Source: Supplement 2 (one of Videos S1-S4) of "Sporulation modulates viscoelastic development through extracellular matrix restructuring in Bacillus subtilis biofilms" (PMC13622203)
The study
The authors grow Bacillus subtilis biofilms on MSgg agar at 30°C and compare wild-type, spore-deficient (spo0A ΔPs) and matrix-mutant strains at 24 and 72 hours, mainly by rheometry, to test how sporulation relates to viscoelastic properties.

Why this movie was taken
It is part of a qualitative test in which biofilm is perturbed by hand with the bottom of a microcentrifuge tube under a stereo microscope. The frame label reads WT: here, NCIB3610 lacking rapP, with constitutive mScarlet, able to form spores. Single greyscale panel; no fluorescence channel is stated for these videos, and brightness differences in the paper's stereo images are attributed to reflectivity. Scale bar 1 mm. The printed clock runs from 00:00:00 to 00:02:59 over 180 frames; its format is not stated (hours:minutes:seconds would mean 1 s per frame). Biofilm age (24 or 72 hours) and exact video number are unsure.

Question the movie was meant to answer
How does a wild-type biofilm respond, during and after contact, to being mechanically perturbed?

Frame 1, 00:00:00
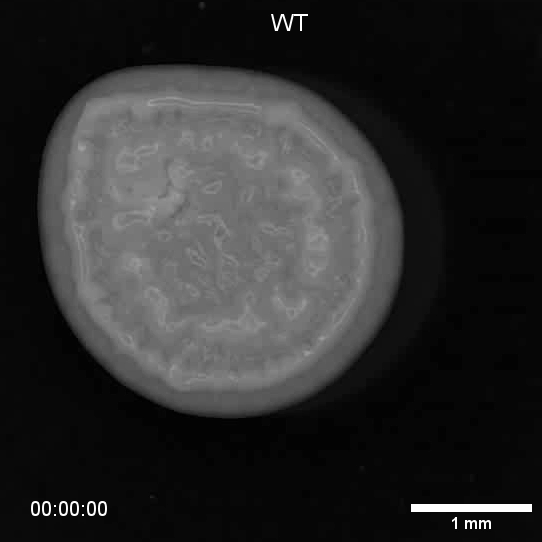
This is an intact, untouched *Bacillus subtilis* biofilm, a colony about 3 mm across in which cells live packed in a matrix they secrete. In other work, that matrix consists mainly of exopolysaccharide and TasA protein fibres, with a water-repellent BslA coat at the surface. Phosphorylated Spo0A links matrix to sporulation: moderate levels favour matrix genes, while higher levels commit cells to forming spores. This strain lacks RapP, a phosphatase that drains phosphate from the relay feeding Spo0A, so it can follow both routes.

The colony already has mechanical structure. A smooth peripheral band, probably the younger growth, surrounds a nearly continuous ridge, and inside it the surface is buckled into short, irregular folds. Such wrinkles are known to arise when growing, matrix-bound cells push against each other and against adhesion to the agar, so the folds suggest a cohesive sheet that can hold stress. Contrast here probably reflects surface relief and reflectivity; neither spores nor matrix can be identified directly, and age cannot be read from the folding alone.

Pressing with a tube will test whether this material springs back, flows, tears or sticks. No contact or damage is visible yet, making this the reference state.

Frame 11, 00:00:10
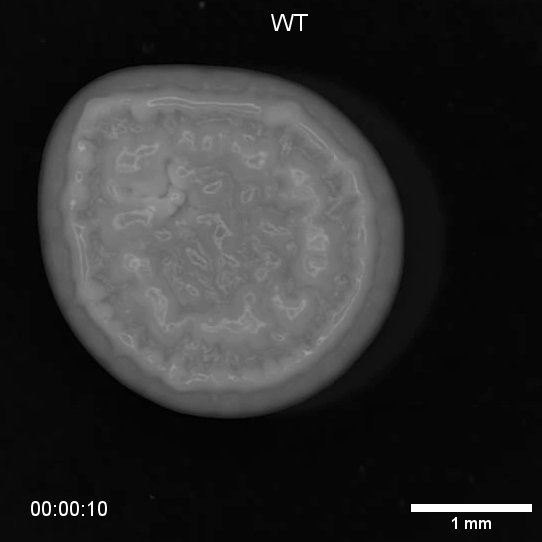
The biofilm is still at rest: its outline, ridge and individual folds keep the same shape and position, and nothing has touched it. The crisper fold detail comes from video compression settling, not from new wrinkling.

This stillness gives a useful baseline. If the clock counts seconds, growth and matrix secretion, which reshape colonies over hours, are far too slow to show here, so a sudden shape change later can be credited to the tube. The folds also show no visible sagging or spreading under their own weight, as expected if matrix-bound cells form a solid-like sheet, though ten seconds without load cannot rule out slow flow.

One refinement: the peripheral band is not entirely smooth. It carries faint, shallow scallops outside the ridge, possibly early buckling where the rim is compressed, though uneven thickness could look the same.

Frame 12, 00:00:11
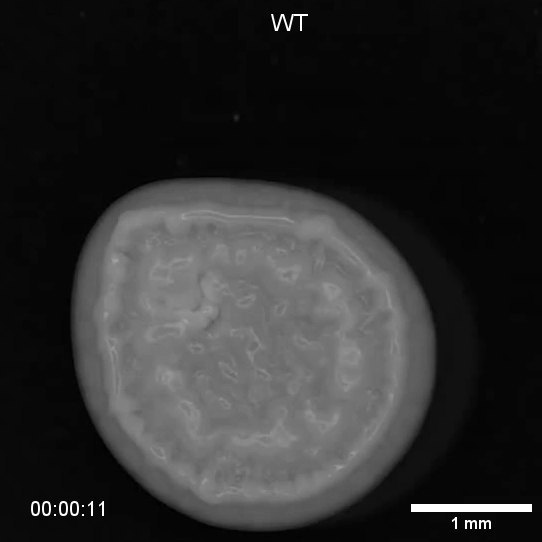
The biofilm has not responded to anything yet: it was carried about 1 mm across the view as a single piece, along with the agar. Specks on the surrounding agar moved by the same distance and in the same direction as the colony, so the dish was probably repositioned by hand for the coming test. The cells did not migrate, and the colony did not slide over its substrate.

The outline, ridge and larger folds keep their shape and spacing, with no visible shear, stretching or lag between rim and centre. The matrix-bound sheet therefore stayed in place on the agar during the move. That fits with adhesion, but says little about stiffness, because moving the dish puts almost no load on so small a colony. The finest folds look fainter, most likely from compression after the jump rather than wrinkles relaxing.

The tube is not in view, so this remains the unloaded state, and later deformation should be judged relative to the agar.

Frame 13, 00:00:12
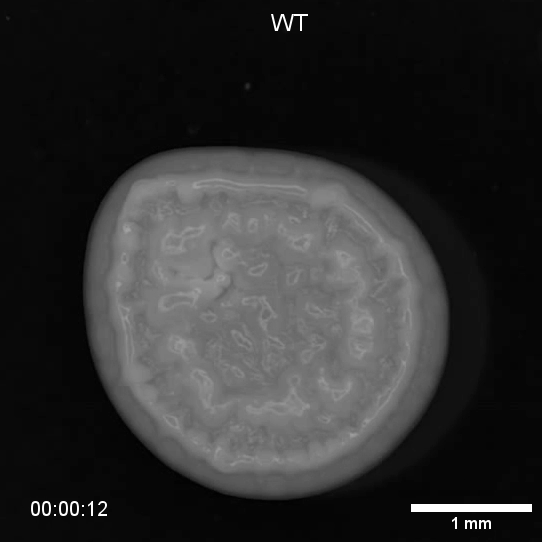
The biofilm is still unloaded and did not deform. It was carried a further quarter of a millimetre or so together with its agar: a speck on the agar beyond the rim moved by the same distance and in the same direction as the colony's edges, ridge and inner folds. This is the dish being repositioned again, with no sliding, spreading or shear of the cell sheet.

The fine folds that had faded are visible again in the same places relative to the ridge, which supports the earlier reading that compression hid them. Wrinkles that had truly relaxed would be unlikely to return within one frame in the same pattern. The persistent pattern, including the dark cleft between the raised folds left of centre, fits relief built into the matrix-bound sheet during growth, though without a load its stiffness remains untested. The tube is not yet in view.

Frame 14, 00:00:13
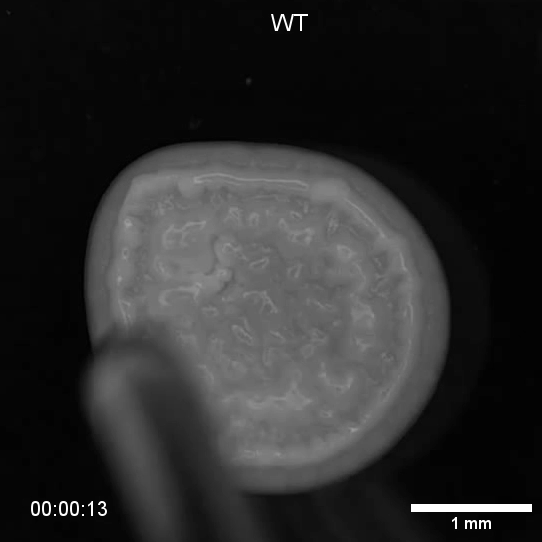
The biofilm is about to be loaded but shows no mechanical response yet. The blurred tip of the tube now covers part of the rim, the ridge and the nearest inner folds. Its blur suggests it is still above the colony's plane of focus, though light contact hidden beneath it cannot be ruled out.

The visible cell sheet does not bulge, tear or get dragged. Its far rim, ridge and central folds all moved about 0.05 mm in one direction, and a speck on the agar moved with them, so this was again the dish. Even next to the tip, the rim keeps its curve and the folds keep their spacing.

Several folds lost part of their bright outline, so closed loops now look like single lines. This is probably the tube blocking light that the wet or coated surface reflects, not folds flattening, because their positions are unchanged. Stiffness, flow and stickiness therefore remain untested.

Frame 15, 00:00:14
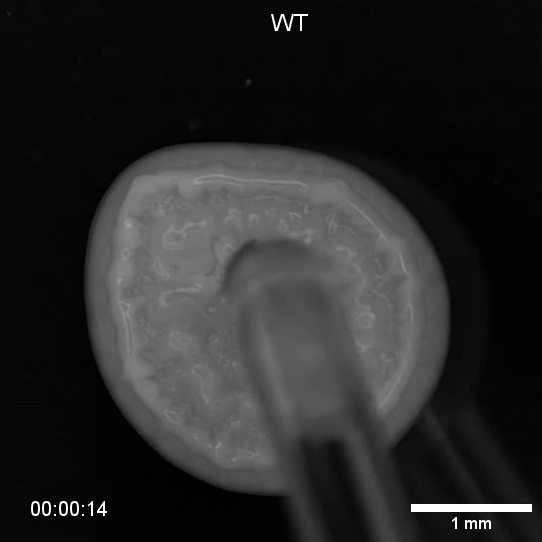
The biofilm is now probably being touched or pressed at its centre, but any deformation stays local. The tube tip has moved from the rim to the middle of the colony, and its end looks sharper, so it lies closer to the colony surface. The dark crescent hugging the tip could be the sheet dipping under load, or simply the tube's shadow, so contact is likely but not proven.

The agar speck has not moved, so the dish is still this time. The outline, the far ridge and the larger folds a few tenths of a millimetre from the tip also keep their places. If the tube is pressing, the matrix-bound sheet is neither sliding on the agar nor dragging its rim inward. Small changes in bright fold outlines probably reflect altered lighting.

The rim and ridge that the tube hid are visible again, continuous and with no tear or trail, so the earlier pass either stayed above them or touched too lightly to leave a mark.

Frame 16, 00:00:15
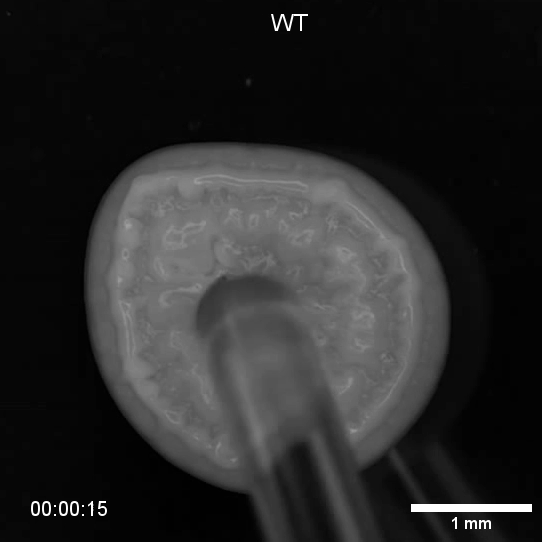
The biofilm now carries a mark where the tube was a frame ago, so the tube had touched it and the sheet has not fully sprung back. The tip has moved about 0.4 mm back across the centre. The patch it uncovered no longer matches its unloaded pattern: a closed fold there has become a row of short, jagged strands, while the folded bulge beside the upper cleft is still in place. Matrix-bound cells at the surface were probably crumpled or sheared together by the light pass, and any elastic recovery was incomplete within one frame. The crescent travelled with the tip, so it is probably shadow or the tube's own rounded end rather than the dent itself, though a dip moving with the tip remains possible.

The agar speck, outline and far ridge stayed put, so the disturbance is confined to the contact and the sheet was not dragged along as a whole. The newly uncovered ridge is continuous. The uncovered centre beside the tube looks smoother, with a few faint streaks. That could be slight smearing of the folds, but uneven light near the tube could look the same. No tear or adhering strand is visible.

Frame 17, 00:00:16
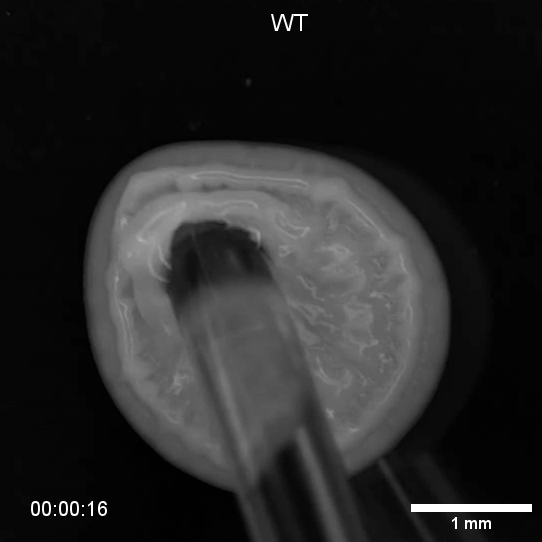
The biofilm is now clearly under load, and its central sheet is yielding as a connected material. The tube tip has advanced about half a millimetre toward the rim, and the cells and matrix ahead of it have piled into a thick, raised bank. The separate folds that stood there are gone or squeezed into smooth arcs that wrap around the tip, as expected when a cohesive sheet buckles under compression.

The disturbance reaches beyond the contact. Folds on the trailing flank have become slanted streaks pointing roughly toward the tip, which suggests that matrix links are passing tension and shear through the sheet. The outer ridge and rim barely move, and the agar speck is still, so the periphery probably remains anchored while the centre slides or shears inside it.

The dark zone at the tip could be agar seen through the tube where the sheet was pushed aside, or shading; no tear is certain. Whether the bank is elastic or permanent can be judged only once the tube withdraws.

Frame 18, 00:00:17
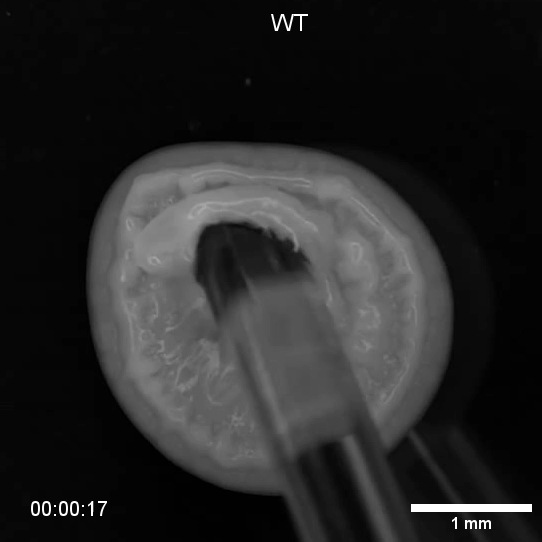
The biofilm is now being pushed sideways, and the compressed bank moves with the load. The tube tip has swung about a quarter of a millimetre across the colony. On the side it approaches, the slanted folds have merged into smoother bulges. On the side it left, the bank's inner edge has followed the tip and the squeezed strip beside the ridge shows fine folds again. This suggests partial elastic recoil, although adhesion to the tube could also pull the sheet along.

Recovery is incomplete: a thick bank remains, with wavy streaks behind it where the sheet was probably sheared. The dark zone now has a ragged border on its leading side, making a local tear down to the agar more likely, though shading through the tube could still contribute.

The rim also shifted about 0.03 mm in the tube's direction while the agar specks stayed still. The matrix therefore probably transmits some force to the edge, through slight sliding or local agar deformation, but the outline remains unbroken.

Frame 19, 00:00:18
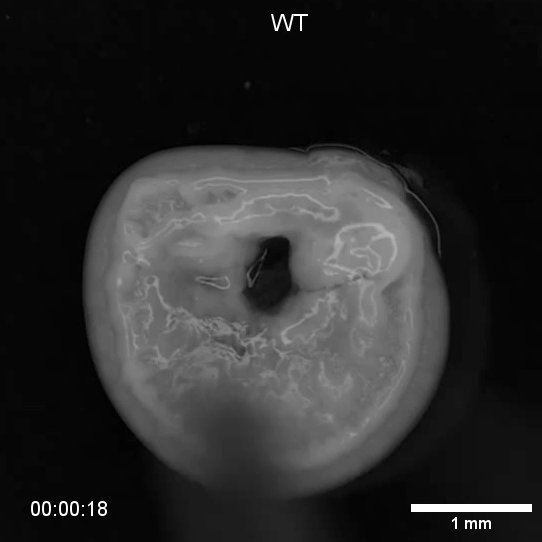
The biofilm has failed locally and has not sprung back to its original form. The tube is lifting away, now only a blur over the lower colony, and a dark opening about 0.4 by 0.6 mm remains where it worked. This strengthens the earlier reading of a tear probably reaching the agar. The opening is narrower than the dark zone before, so its walls may have recoiled or flowed inward, though unseen tube movement between frames could also have pushed them. Away from the wound the response was elastic: the rim on the far side, displaced a frame ago, is back at its unloaded place on the agar to within about 0.01 mm.

The surrounding cells and matrix still hold together as thick, smooth lobes. A fine seam runs from the opening to a new mound near the rim, either a crack or two flaps meeting. Ragged, crumpled strands opposite suggest the sheet was torn and compressed there.

The rim beside the mound is now disrupted and bulges roughly 0.1 mm outward, so its anchorage was overcome there. A thin line lies up to about 0.15 mm outside the undisturbed edge, so it is not a trace of that edge. It is probably fluid or residue left where an unseen push carried the sheet before its edge drew back. No strand visibly joins the colony to the tube.

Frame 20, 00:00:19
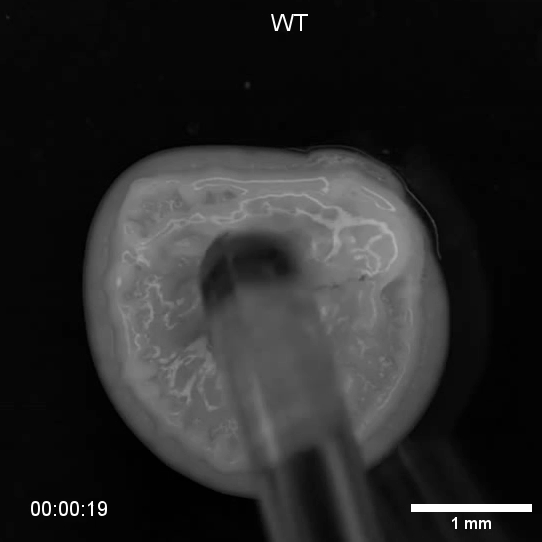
The biofilm is loaded again, most likely around its existing wound, and the new strain stays in the central sheet. The tube has returned, so its withdrawal a frame ago was only a pause between strokes. Its end now covers the opening, and the dark zone reaches about 0.3 mm beyond the opening's former edge on one side. The wound may be widening, though the tube's own dark end could account for this.

On that flank, crumpled strands have become coarser folds fanning away from the tube, beside a smooth trough. This suggests matrix-linked cells are being pushed or sheared together rather than dispersing as loose cells. Bright outlines of the bank and the rim-side mound now join, perhaps through compression or changed reflection. The seam looks fainter and broken, so its flaps may be pressed together.

The outer rim and agar speck stay put, so most of the periphery remains anchored. The disrupted rim has not recovered, favouring lasting damage there.

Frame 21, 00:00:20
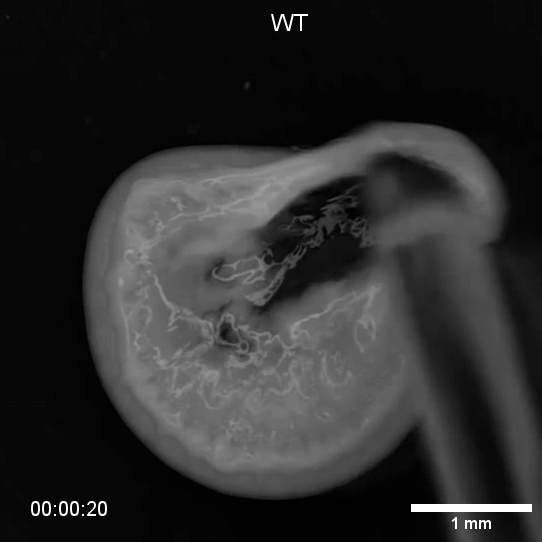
The biofilm is being torn open while its rim stretches instead of breaking. The tube has swept about 1.5 mm outward from the centre, carrying that sector's rim roughly 0.75 mm past the edge it had before any contact. Cells and matrix now form a continuous, smooth band looped around the tip. Ridges that ran along this side have been drawn into straight lines converging on the band, as expected if matrix links carry tension into the neighbouring sheet. Whether the band is stretched elastically or has flowed will show only on release.

Behind the tip, the wound has become a long trench as dark as bare agar, confirming a full-depth tear. It runs close to the earlier seam, which favours a crack there. Ragged strips left in the trench are probably matrix-bound remnants still stuck to the agar, so the sheet failed partly within itself.

The far rim and agar speck have not moved, so anchorage was lost only locally. A small pit beside the trench was hidden by the tube and cannot be dated.

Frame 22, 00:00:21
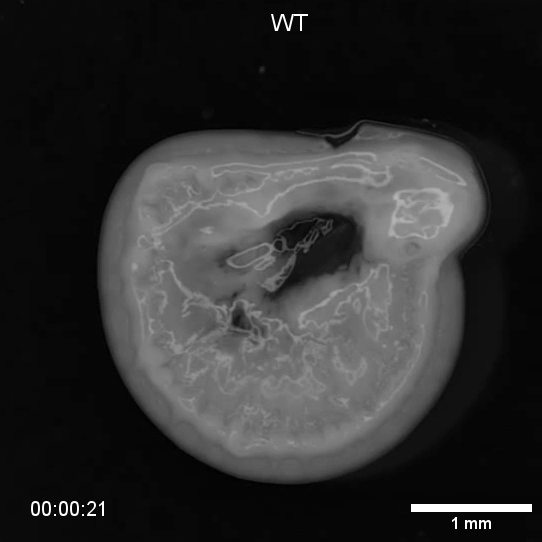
The biofilm recoils partly now that the tube has left it, showing both elastic recovery and permanent change. Measured against the agar, which moved about 0.2 mm with the dish, the stretched lobe's outer edge has drawn back roughly 0.3 mm. Its band has also moved about as far inward over the trench, while the opposite wall and the strips left in the trench stayed put. Matrix links in the stretched band probably stored tension that pulled it back, although the departing tube could have dragged it too.

The shape is not restored: a bulge still protrudes, suggesting that matrix bonds slipped or broke and the material flowed. The trench's outer end is now filled by thick, continuous material, probably displaced biofilm that slumped or was pushed behind the tube. A crumpled patch near the former contact may be compressed surface or a tube imprint. The rim, continuous under tension, now has a sharp notch beside the lobe, perhaps a buckle formed during recoil or a small tear.

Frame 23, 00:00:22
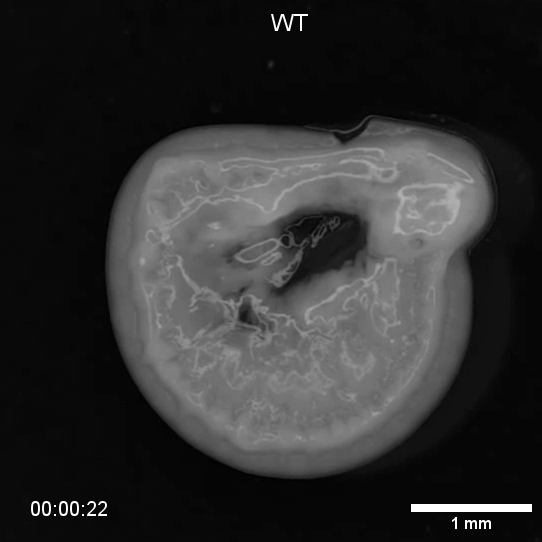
The biofilm is now nearly at rest in its new shape, so most of the fast recoil ended within about a second of the tube leaving, if the clock counts seconds. The dish moved about 0.08 mm, carrying the agar speck, rim, pit and torn strips together. Against that reference, the lobe's outer edge barely retreats, the rim notch remains, and the trench stays open.

Only slight creep is possible: the trench's outer end sits perhaps 0.03 mm further inward, near the limit of measurement. Matrix still under tension could be pulling it, or the displaced mass could be slumping slowly.

The crumpled patch keeps its outline but has lost several inner creases. Its surface may be relaxing, although a changed reflection after the dish moved could do the same. The lasting bulge supports permanent deformation, while the open trench and sharp strip edges suggest the matrix holds its shape rather than flowing quickly like a liquid. Slower recovery remains possible.

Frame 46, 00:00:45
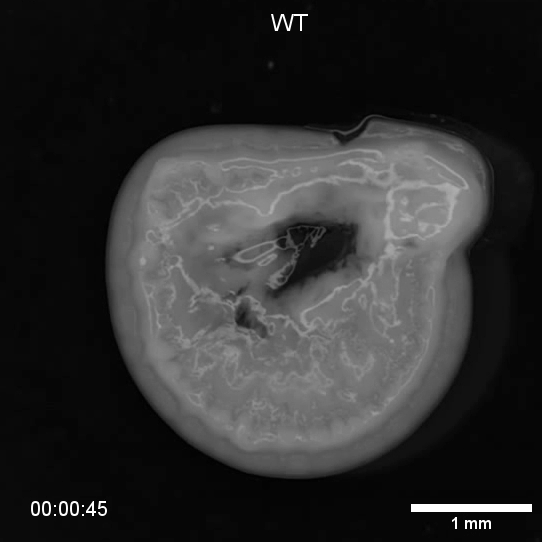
The torn biofilm is still recovering slowly with no tube in view, so it was less settled than I judged a frame ago. With the agar speck still, the lobe's outer edge drew back by up to about 0.04 mm, nearly all of it within the first seven or so clock units. The thin line that borders the lobe moved in with it, so it is probably a wet film or surface skin attached to the edge. The trench's outer end moved further, about 0.05 to 0.1 mm inward, and more slowly: more than half came in the first several clock units and the rest tailed off over about twenty. This is typical viscoelastic recovery: stretched matrix probably pulls back while cells and fluid between its fibres resist. Slumping could help narrow the trench, but would not readily pull the outer edge back.

At the lobe's base a dimple flattened to a slit and a bright fold formed, probably as the returning material compressed its neighbour. The pit beside the trench widened, perhaps under residual tension. The crumpled patch broadened and shifted toward the trench with the returning material, and its inner creases stayed reduced to a few spots and arcs, which supports relaxation of its surface. The bulge, notch and open trench persist, so recovery remains partial.

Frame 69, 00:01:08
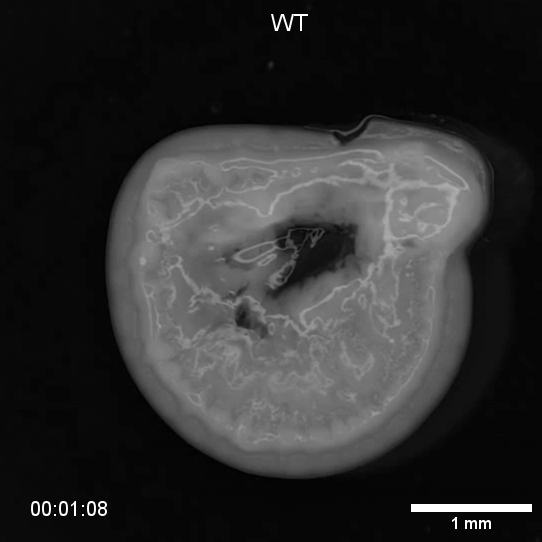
The torn biofilm has almost stopped recovering, and what remains looks permanent on this timescale. With the agar speck still, the lobe's outer edge, the rim notch and the pit hold their places. The trench's outer end creeps inward by at most about 0.02 mm, close to the measurement limit. If the clock counts seconds, that is far less over these 23 seconds than over the previous 23, so recovery has slowed toward a plateau.

This pattern fits a viscoelastic solid whose stored tension is largely spent or now balanced by adhesion to agar and by compressed neighbouring folds. Matrix links broken or rearranged during the stroke probably set the new shape. The trench walls do not slump shut, which argues against rapid liquid-like flow and suggests a yield stress, though very slow flow remains possible.

The strips in the trench stay attached, but their bright outlines have thinned slightly, perhaps as surface fluid redistributes or dries. Regrowth would be too slow to contribute.

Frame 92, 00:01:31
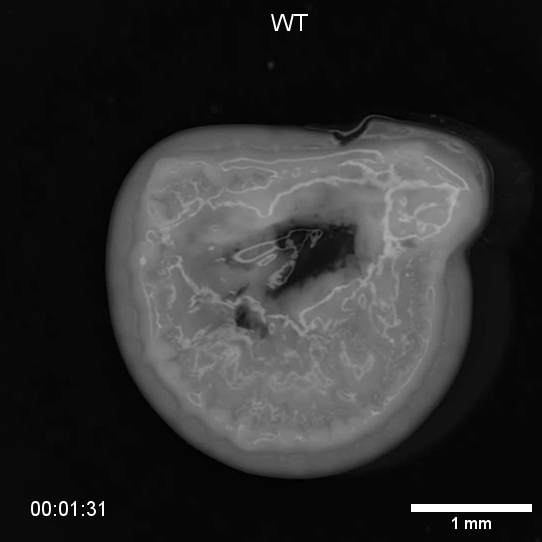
The bulk of the torn biofilm has reached a mechanical plateau: its cells and matrix hold the new shape, with no measurable further recoil or flow. The agar speck is still, and against it the lobe's outer edge, the rim notch, the pit and the crumpled patch all keep their places. Any inward creep of the trench's outer end is now about 0.01 mm or less, too small to separate from measurement error.

This supports the earlier reading that viscoelastic recovery was slowing toward an end. Whatever stress remains in the matrix is probably too weak to break its links or its adhesion to the agar, so the trench stays open and the bulge stays out, as expected for a soft solid with a yield stress. Flow too slow to see over 23 clock units remains possible.

The strips in the trench stay attached, but the slender one near the trench's roof keeps losing bright outline at its free end, while the thicker strips do not. Fluid draining or drying from this thin, exposed remnant could do this, as could slow rounding of the strand. The untouched folds and rim opposite the lobe are unchanged, so damage has not spread there.

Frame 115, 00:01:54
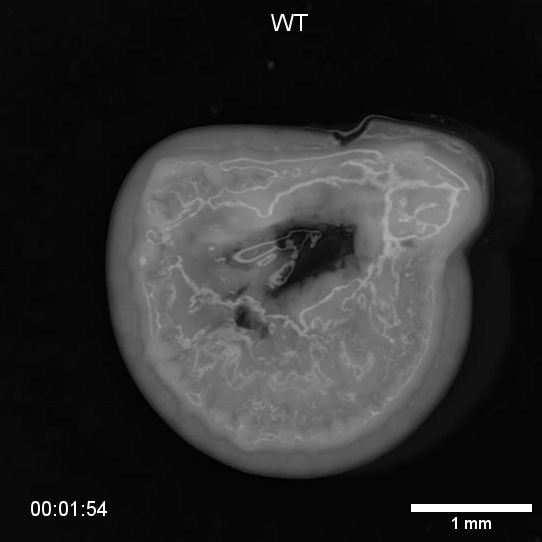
The torn biofilm keeps the overall shape left by the stroke and the partial recoil that followed. With the agar speck still, the lobe's outer edge, the rim notch, the pit and the trench walls all hold their places. Only the slender strip near the trench's roof still changes: its outline thins a little more and its free end draws back by about 0.02 mm, while the thicker strips stay the same. That selectivity favours draining, drying or rounding of a thin, wet remnant over renewed motion of the sheet.

The plateau of the bulk has now lasted about 46 clock units, which strengthens the case that the remaining deformation is permanent on this timescale and makes continuing viscoelastic creep less likely. It does not show that the matrix alone holds this shape. Adhesion to the agar could also pin the displaced lobe and keep the trench open, so a yield stress within the biofilm remains an inference. The movie also cannot separate the contributions of matrix and spores to this behaviour, which needs the mutant comparison.

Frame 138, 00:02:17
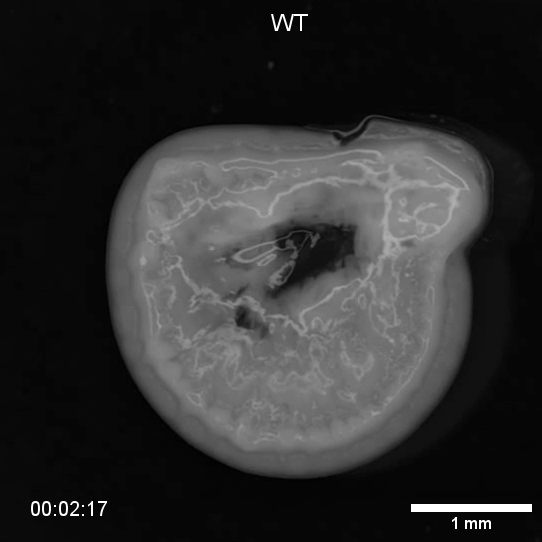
The bulk of the torn biofilm did not measurably change: with the agar speck still, the lobe's outer edge, the rim notch, the pit and the trench walls all keep their places. The slender strip near the trench's roof is the exception, as the open loop at its free end has closed into a single solid tip. A thin film spanning the loop may have drained or dried, or the strand may be rounding up; the thicker strips look the same as before.

The plateau has now lasted about 69 clock units. If these are seconds, the visible recovery was confined to a fast recoil and a slower phase lasting tens of seconds, and any remaining relaxation of the sheet must be much slower or too small to see. The intact rim opposite the lobe keeps its curve and faint scallops, so any residual stress is not spreading damage or dragging that side inward. The matrix, its adhesion to the agar, or both probably hold the shape. The cells have not closed the wound, as expected, since growth and new matrix secretion would probably need hours.

